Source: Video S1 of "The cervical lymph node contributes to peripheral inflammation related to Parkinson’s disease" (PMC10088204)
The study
The authors compare the structure, fluid flow and inflammation of the deep cervical lymph node (dCLN) in wild-type mice and in A53T mice, a Parkinson's disease model that overexpresses mutant human alpha-synuclein in the central nervous system.

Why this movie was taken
It is the wild-type control of a pair; the other movie shows an A53T mouse. In an anaesthetised mouse (males about 8 months old were used), the neck was opened to expose the dCLN under a low-power 5x objective. The red fluorescent tracer Qdot 605 was infused into the cerebrospinal fluid at the cisterna magna, and the mouse was put back under the microscope. Red is Qdot 605 signal; dim red elsewhere may be tissue background. Single panel, no labels, clock or scale bar. The methods state one image every 30 s for 80 min, but the file has only 71 frames, so the real interval per movie frame is unsure. It is also unsure whether the first frame is before or after infusion.

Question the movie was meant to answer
How does tracer signal in the exposed dCLN region change over time, and where is it distributed?

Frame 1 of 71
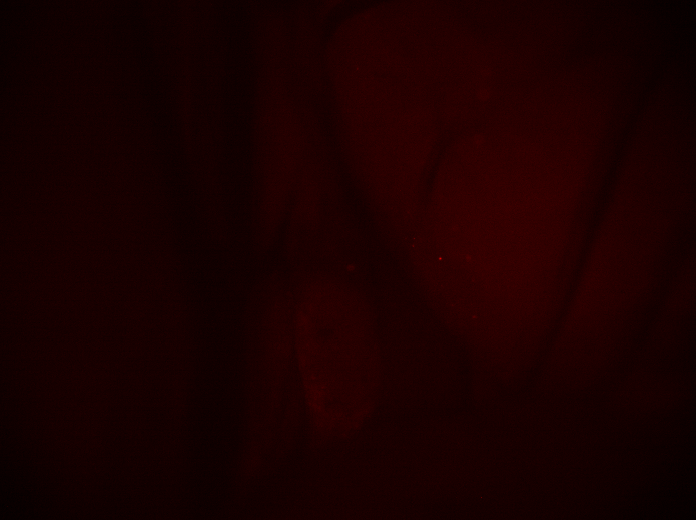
The deep cervical lymph node filters fluid leaving the brain. Cerebrospinal fluid is known from other work to drain along meningeal lymphatics and cranial nerve routes, including through the nasal region, into collecting vessels whose valves and contractile muscle drive lymph to the node. Lymph enters the subcapsular sinus beneath the capsule, passes through cortical and medullary sinuses lined by macrophages, and leaves by efferent vessels. Qdots are probably too large to pass freely into the node's fine conduits, so their signal should mainly report sinus flow and uptake by sinus cells. Infusing them at the cisterna magna therefore tests how fast, and into which parts of the node, this wild-type mouse delivers CSF.

At this moment the node holds little or no detectable tracer. The small oval body lying beside a dark longitudinal band, perhaps a vessel or a gap between tissues, is probably the dCLN; it barely exceeds its surroundings, and the larger neighbouring tissue, perhaps muscle or gland, is as bright or brighter, which fits autofluorescence. Faint granular signal along one side and the lower end of the oval could be the first Qdots in a peripheral sinus, or autofluorescent cells. Only a later rise there would distinguish them.

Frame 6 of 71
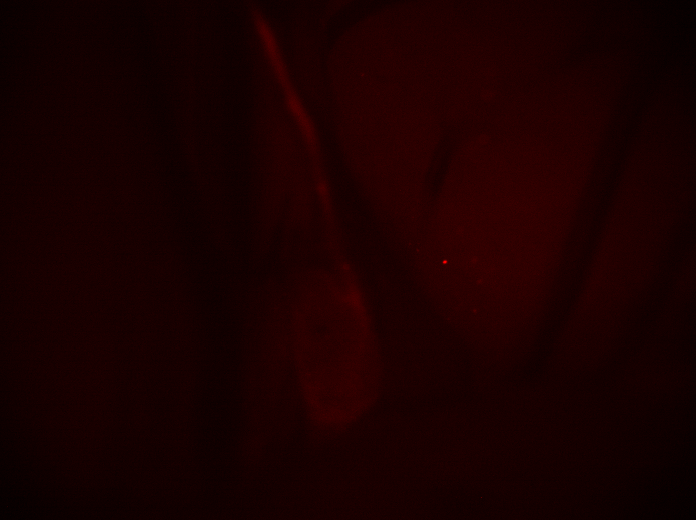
The node is now receiving cerebrospinal fluid tracer through what is probably an afferent collecting lymphatic. For five frames the route stayed dark; then, within one frame step, a thin vessel running to the node's upper pole filled with Qdot. Flow was not seen advancing, but signal that is strongest far from the node and fades toward it fits delivery rather than outflow. The vessel's uneven brightness and width may reflect valve-bounded segments that pump lymph onward.

Inside the node, tracer marks the entry point and the margin facing the larger tissue, with a weaker rise around the lower end, while the centre stays dimmer. This fits spread through the subcapsular sinus before deeper filling. The earlier granules did not build up before the vessel filled, so they were more likely autofluorescence. The larger tissue barely changed, supporting background there too. The abrupt onset could be a fast-arriving bolus or a recording pause for infusion, so transit time cannot be read here.

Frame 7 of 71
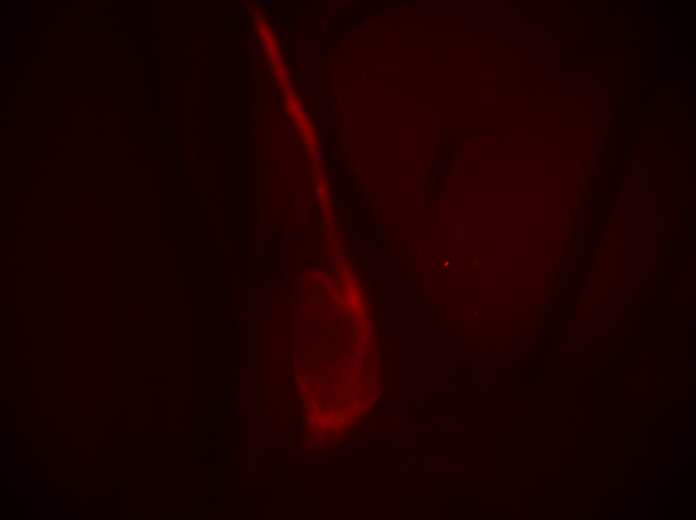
The afferent lymphatic is now delivering tracer along its whole visible length, and lymph is spreading around the node faster than into it. The vessel's dim final stretch has filled down to a bright junction with the node, which strengthens the case for inflow. From that junction, Qdot traces an arc over the upper pole, the margin facing the larger tissue and the lower part of the opposite margin, while the centre brightens much less. This is what an open subcapsular sinus would do: its low resistance carries particles around the cortex, whose densely packed lymphocytes and narrow conduits probably exclude them. Looking edge-on through a thin sinus would also exaggerate the rim.

The lower pole is now especially bright, with a faint taper beyond it. Sinus lymph may be collecting there near a medullary exit, but an outgoing vessel is not yet clear. The larger tissue did not brighten, so the rise is local delivery.

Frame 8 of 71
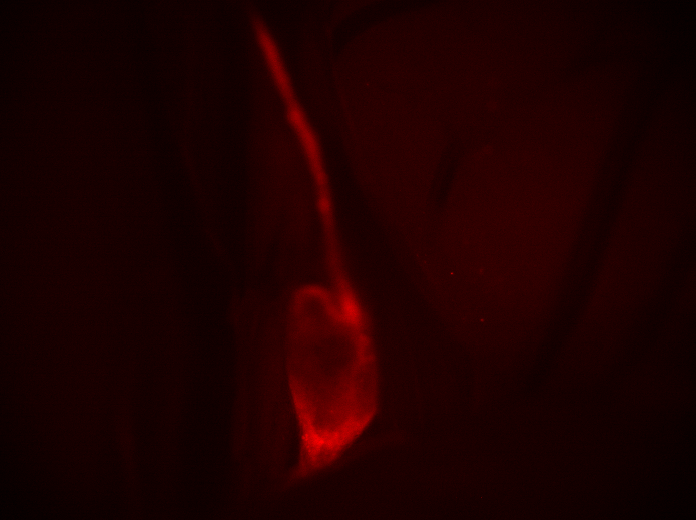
The node is now accumulating tracer faster than its supply is growing. The afferent vessel still brightens, by about a third overall and most along its stretch near the node, so delivery has not yet levelled off; but Qdot signal in the node rises more than twofold. The gain is greatest at the lower pole, far from the inlet, which has overtaken the entry junction. Lymph is therefore probably slowing and leaving particles there, as expected in a branching medullary sinus network. Mouse nodes are known to have cortex on the afferent side and medulla on the efferent side (PMC9251010), which suits this location.

The lower-pole signal is now granular. Macrophages lining medullary sinuses are known to capture particles avidly, so the grains may be cells beginning to bind or engulf Qdots, or tracer filling a sinus mesh. The tissue has shifted and this pole looks sharper, so better focus may have revealed some of the texture and added to the local rise. Clearance later would tell retention from passing lymph.

The upper-central region remains dimmest, still consistent with cortex bypassed by sinus flow. The taper below the node is clearer and could be the start of an efferent vessel, but no outflow is visible along it.

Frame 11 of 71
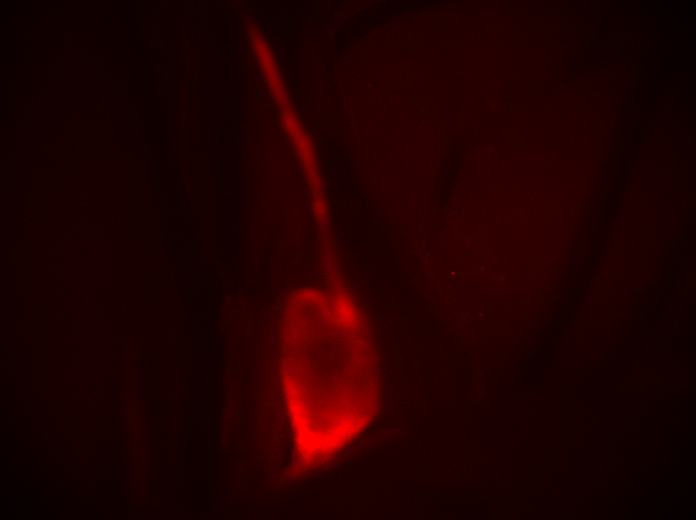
The node keeps taking in tracer faster than it loses it, and the lower pole acts as the main trap. Signal there rises at each frame step while the afferent vessel stays about as bright, so inflow seems steady and Qdots are building up downstream. The tissue now looks softer, so the focus change suspected earlier cannot explain this continuing rise.

The bright zone has also thickened and climbed the lower margin opposite the larger tissue, forming a continuous cup around the pole. The entry junction changes little. This fits particles collecting in connected peripheral and medullary sinuses, probably through macrophage capture, slow drainage or both. The grains have merged, but blur and near-saturation could hide them, so this says nothing about uptake.

The upper-central region remains darkest even as the tissue around it brightens, supporting a cortex that Qdots mostly bypass, although out-of-focus light from the sinuses may add to its weak signal. The taper below still shows no clear outflow.

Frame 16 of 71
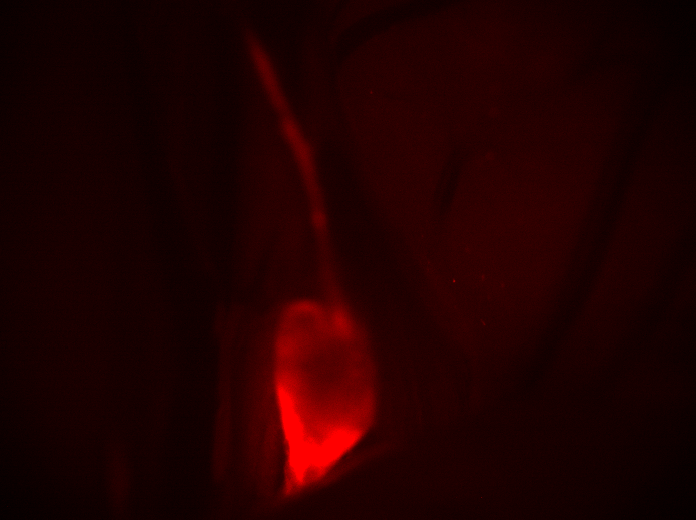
The node now holds its tracer while the supply weakens, which separates retention from passing lymph better than before. The afferent vessel and entry junction hold nearly steady at first, then the vessel loses about half its signal over the last few frames, so the steady inflow noted earlier no longer applies. The lower-pole deposit grows while supply lasts, then levels off as the vessel fades, and does not fade with it. Lymph arriving now probably carries fewer Qdots as the first bolus passes, although weaker filling of the vessel or slight defocus could also dim it. The larger tissue stays as bright, which argues against bleaching or dimmer illumination.

The upper sinus near the inlet is losing signal while the lower pole keeps what it gained, consistent with lymph rinsing particles downstream into a trapping region, probably medullary sinuses rich in macrophages. That deposit now appears as a broad wedge; near-saturation hides its structure and could hide a slow further rise. The upper-central cortex brightens by a small amount, then stops and remains the dimmest part, which could be light from the surrounding sinuses. No efferent vessel has clearly filled, so particle export remains undetected.

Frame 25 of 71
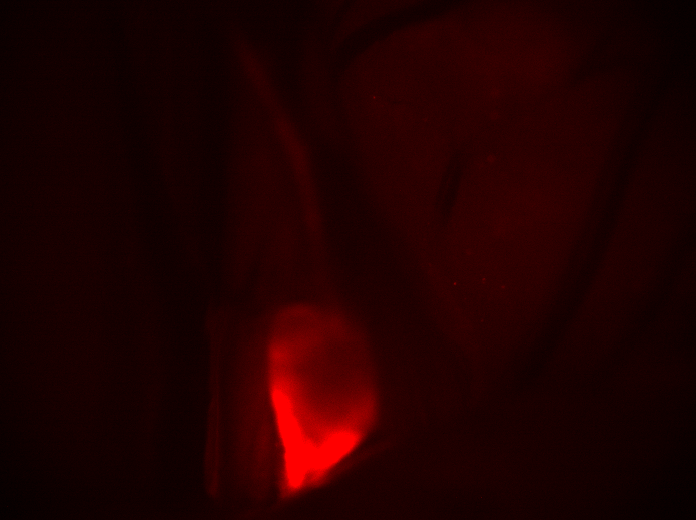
The node keeps most of its captured tracer as the incoming supply runs down. The afferent vessel fades steadily to a faint trace, and the entry junction and the arc over the upper pole fade with it. The large neighbouring tissue stays about as bright, so dimmer illumination is unlikely; lymph entering now probably carries far fewer Qdots, though reduced filling or softer focus of the vessel could contribute.

The lower-pole wedge persists and its arms thicken slightly, which suggests that particles there are bound, engulfed or held in slow-draining sinuses. Saturation would hide a modest loss or gain. Retention also extends upstream: a patch on the margin opposite the larger tissue, above the wedge, brightens while the inlet side clears. The earlier rinsing of the upper sinus is therefore uneven, perhaps because macrophages or slow flow differ between regions.

The cortex stays dim. The faint streak below the node does not brighten, giving no support for it as a filling efferent vessel.

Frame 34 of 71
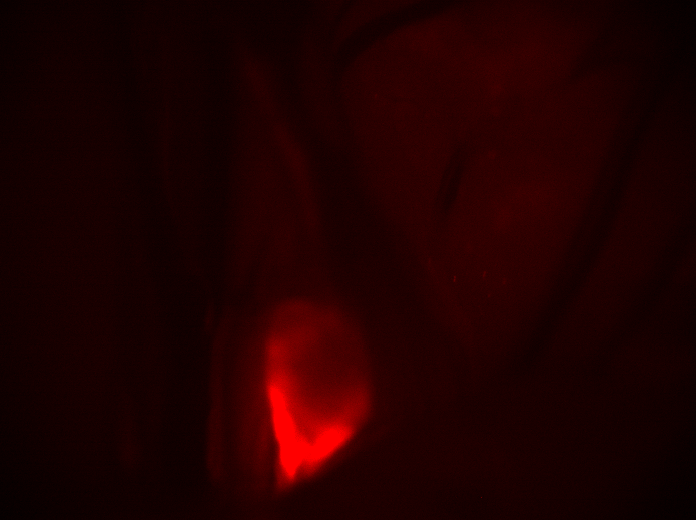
The node is now in a slow washout phase: almost no new tracer arrives, and the captured pool may be starting to shrink. The afferent vessel fades gradually until it barely stands out from the surrounding tissue, and the sinus arc over the upper pole dims with it, while the large neighbouring tissue stays about as bright. Lymph may still be flowing, but it probably carries few Qdots and rinses loose particles from the sinuses near the inlet.

The lower-pole deposit no longer grows. Its brightest zone narrows modestly, most clearly in the arm toward the larger tissue, which suggests that loss now slightly exceeds supply. Part of the narrowing, especially in the latest frame, could be tissue shift and softer focus. Most of the deposit remains, as expected if macrophages or slow-draining sinuses hold it. The patch above the wedge has stopped brightening, so retention there has levelled off too. No efferent vessel fills, so the route of any loss is unseen.

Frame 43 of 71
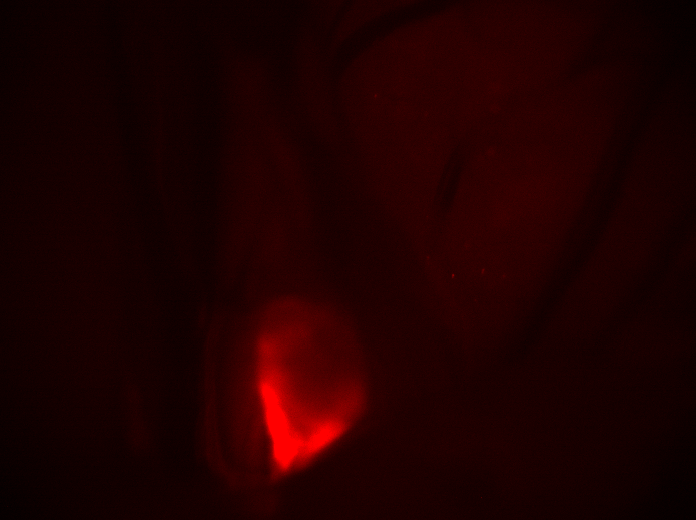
The node keeps clearing tracer slowly, and the clearance is uneven. The arm of the lower-pole deposit facing the larger tissue thins and drops out of saturation over part of its length, while the arm on the opposite margin stays broad and bright. The narrowing continues across several tissue shifts and the larger tissue does not dim, so the earlier suspicion of net loss is strengthened, although softer focus may still exaggerate it in the latest frame. Sinuses in the thinning arm are probably better rinsed or hold fewer particles in macrophages; the opposite arm may only look stable because it is saturated.

The afferent vessel has now almost merged with background, so resupply is probably minimal, but lymph without Qdots could still be flowing and doing the rinsing. The cortex remains dim, with no sign that lost particles moved inward. A faint loop beside the node and a streak below it are visible now, but the node has shifted and neither fills progressively, so they do not establish an efferent route.

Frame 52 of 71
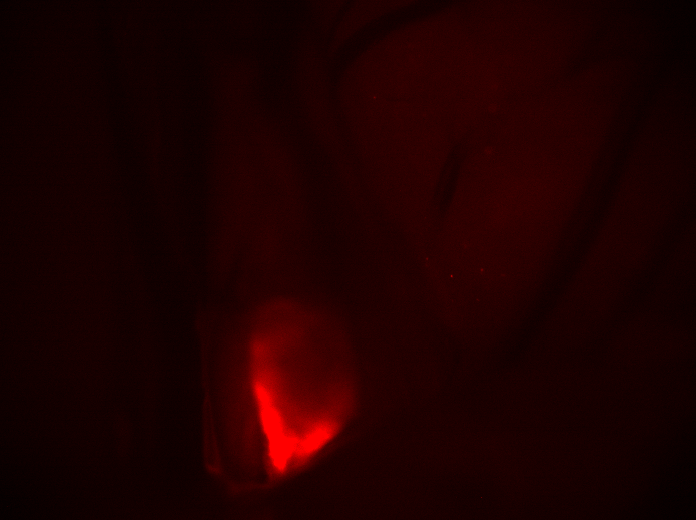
The node holds most of its captured tracer but keeps losing some slowly, and from nearly all of its visible area, not only the edges of the deposit. The arm facing the larger tissue thins, regains a broad saturated band, thins again and recovers as the tissue shifts, so its abrupt swings are focus or position effects. Beneath them, the brightly labelled area shrinks by about a sixth over these nine frames, and the patch above the wedge, the upper sinus arc and the dim centre all fade, while the larger tissue stays about as bright. Weakly held particles are probably still being rinsed away, although a gradual sinking of the node could add to the decline. The persistent wedge fits Qdots bound or engulfed by sinus macrophages, or held in slow-draining sinuses; this movie cannot separate these.

The afferent vessel remains at background, so no second bolus is evident, and the cortex stays dim. The loop beside the node sharpens and fades with the same shifts, so it is more likely a tissue edge or vessel coming into focus than an efferent lymphatic filling.

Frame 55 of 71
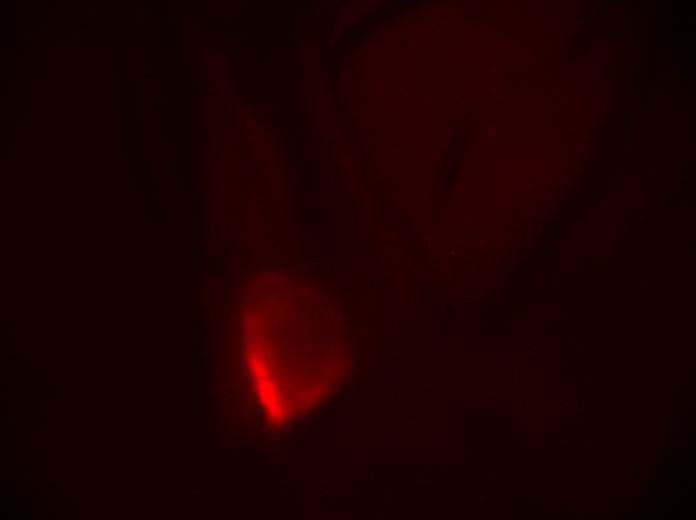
The node probably has not emptied here; it holds its captured tracer steadily until the tissue abruptly changes position. The lower-pole deposit keeps its form for three frames. Then, in a single step, the node moves toward its inlet side, its lower end looks shorter, the arm facing the larger tissue falls to a dim band, and the opposite arm narrows to a strip. Qdots bound or engulfed by macrophages, or sitting in slow sinuses, would not be expected to leave that fast after such a long plateau, and no outgoing vessel or surrounding tissue brightens to receive them.

The upper arc barely changes, and the cortex and the larger tissue dim only by about a tenth, far less than the pole, so weaker illumination cannot account for the loss. The node has more likely tilted or sunk at its lower end, hiding part of the deposit or taking it out of focus. A recording gap could also conceal slower loss; recovery of the arm would favour tilt. The loop beside the node vanishes in the same step, again unlike efferent flow.

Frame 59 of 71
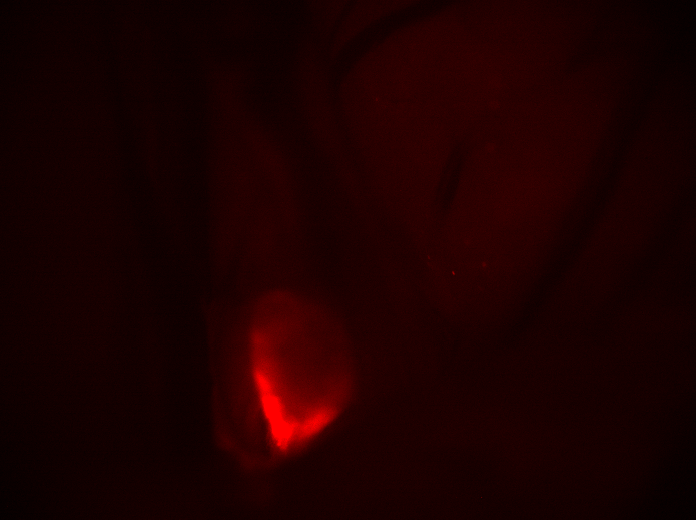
The node still holds its captured tracer, so the sudden dimming in the last interval was mainly tilt or defocus, as suspected, and not emptying. As the node slides back away from its inlet side, the lower-pole arm facing the larger tissue recovers stepwise from a dim band to a near-saturated strip, and the opposite arm widens. Fresh supply cannot easily explain this: the afferent vessel stays at background, and the upper arc and cortex do not brighten, with the arc if anything slightly dimmer.

The deposit now resolves into two arms meeting at the pole, with a ragged, faintly granular tip. That fits Qdots held in separate sinus stretches or clusters of macrophages, though single cells cannot be identified at this magnification. The arm's recovery is incomplete compared with the earlier broad wedge, so slow loss remains possible beneath the movement. The loop beside the node returns along with the sharper focus, again suggesting a tissue edge rather than a filling efferent vessel.

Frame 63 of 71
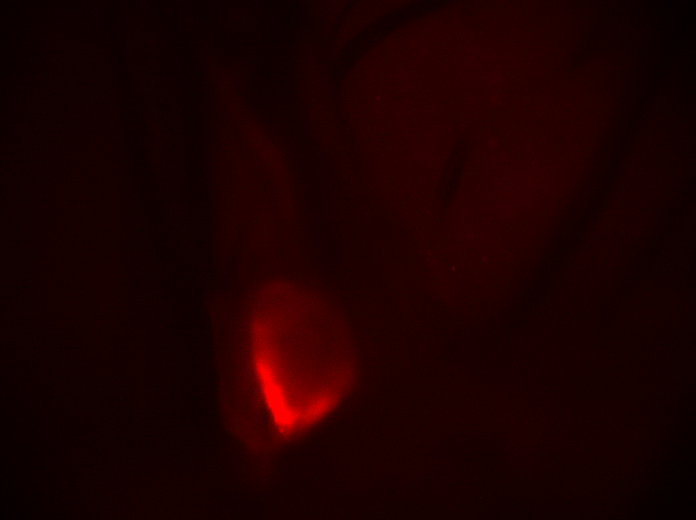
The node still holds most of its captured tracer, with no clear new phase of filling or emptying. The lower-pole arm facing the larger tissue dims over two steps as the node shifts, stays weak, then partly recovers without any comparable rise in supply. Such a reversible change again points to position or focus. The arm on the opposite margin stays saturated throughout and only looks slightly slimmer, so its Qdots are probably held by sinus macrophages or in slow-draining sinus stretches.

The arm facing the larger tissue has not returned to its earlier broad band at any point here. It may be losing loosely held particles slowly, or simply hold a thinner layer that defocus hides more easily; this movie cannot decide. A faint line along the course of the afferent vessel becomes clearer and gains about half in signal, while the larger tissue does not brighten. It could be the first trickle of late tracer or the vessel moving into better view; the upper arc and entry region do not clearly brighten, so renewed delivery is not established. The cortex stays dim and no efferent vessel fills.

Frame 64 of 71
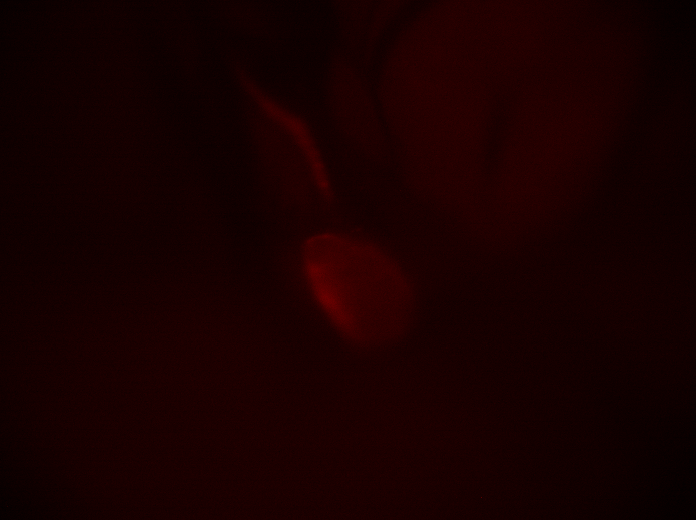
The node and its afferent vessel have been abruptly repositioned, so this step cannot be read as emptying. The node shifts toward the larger tissue and its inlet side and looks shorter, while the larger tissue moves and blurs too. The saturated deposit falls to a dim band on the margin opposite the larger tissue, and the other arm disappears. Captured Qdots would be unlikely to leave so suddenly, and no outgoing vessel receives them. The lower pole has probably tilted away or been covered by tissue or fluid, although a recording gap could hide real loss.

The afferent vessel reappears as a thin bright line, and the capsule edge at the upper pole sharpens. Summed across its width, the vessel carries about twice the tracer signal it had one frame before, although the larger tissue dims. Sharper focus should narrow a vessel more than add to its total, so some Qdot-bearing lymph may have arrived or been pushed along by the movement. Removal of overlying tissue or fluid, revealing tracer left in the lumen or wall, is the alternative, and the node shows no new filling. My earlier inference that supply was minimal is therefore open again.

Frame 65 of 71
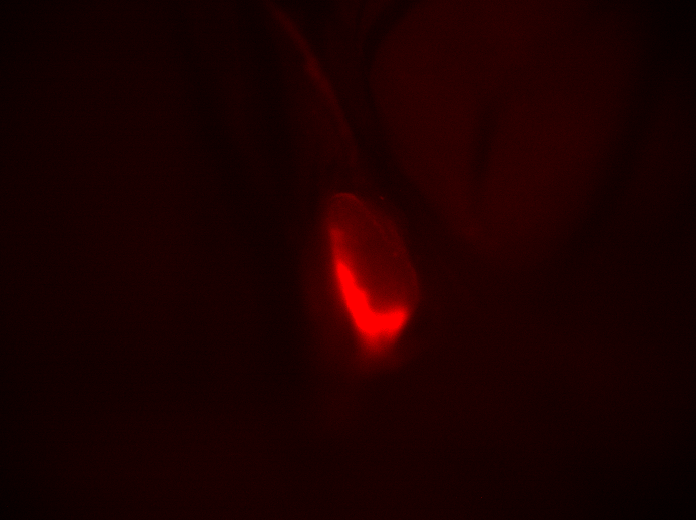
The node did not lose its captured tracer in the last step: the lower-pole deposit returns to saturation at once, with both arms again meeting at the pole, so the previous dimming was tilt, covering or defocus, as suspected. A new pulse of lymph is a poor explanation for the deposit's return, because the entry region stays dim and the signal reappears in the same downstream region as before. Qdots therefore remain held there, probably in sinus macrophages or slow-draining sinuses. The arm facing the larger tissue is also bright again near the pole, which weakens the idea that this arm had emptied, although its upper part remains dark.

The afferent vessel loses about two fifths of its signal in this step but can be followed as a thin line, somewhat stronger than before the repositioning. That fits either a small pulse passing through or residual tracer whose visibility depends on position. With the node sharper, a faint rim appears along the margin facing the larger tissue, perhaps capsule or a nearly cleared subcapsular sinus. The cortex stays dim, and the diffuse glow below the pole does not establish an efferent vessel.

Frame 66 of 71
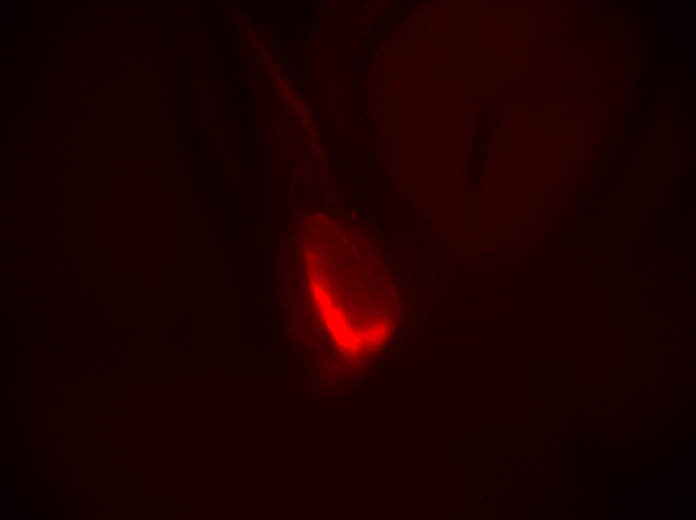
The node keeps its captured tracer through another change of position, with no visible filling or emptying of its deposit. As it moves away from the inlet side, the lower-pole arm facing the larger tissue falls just below saturation and the opposite arm slims a little, but both still meet at the pole. The capsule-like rim softens in the same step, so slight defocus or tilt explains the dimming better than Qdots washing out. The opposite arm's uneven inner edge persists despite the shift, which suggests tracer fixed in particular sinus stretches or macrophage clusters, though single cells cannot be resolved.

The afferent vessel shifts with the node and, although broader and softer, gains about a third in total signal while the larger tissue stays the same. Softer focus should not add signal, so a little Qdot-bearing lymph may be arriving. The entry region and upper arc do not yet brighten, and one step is too short to exclude residual tracer brought into view. The cortex stays dim, and the glow below the pole is diffuse and fails to extend as a vessel, so export remains undetected.

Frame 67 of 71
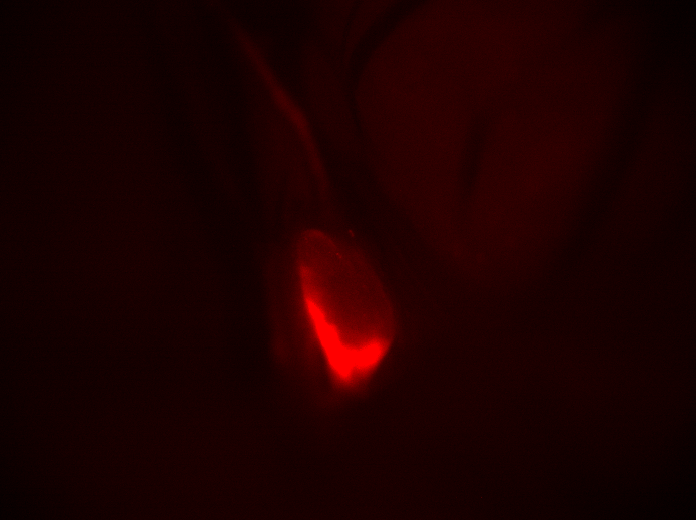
The node still holds a large store of captured tracer, and more of it comes back into view as the lower end moves away from the inlet and the node looks longer. In one step the lower-pole arm facing the larger tissue returns to saturation, the opposite arm widens, and the two join in a broad, notched wedge. Fine specks near the upper margin sharpen at the same time, so better focus or less tilt explains this sudden gain more simply than new Qdots. The afferent vessel is still a thin line but gains signal again, by roughly a tenth; that continues the previous step's rise without proving delivery, because the entry region and upper arc do not clearly fill.

This recovery weakens my earlier suggestion that the arm facing the larger tissue was slowly losing tracer, although saturation could still hide a modest loss. The glow below the pole shrinks as the wedge sharpens, so it was probably blurred light from the deposit, not an efferent vessel. The wedge's same downstream position and irregular inner edge fit Qdots held by sinus macrophages or in slow-draining sinuses, while the cortex stays comparatively dim.

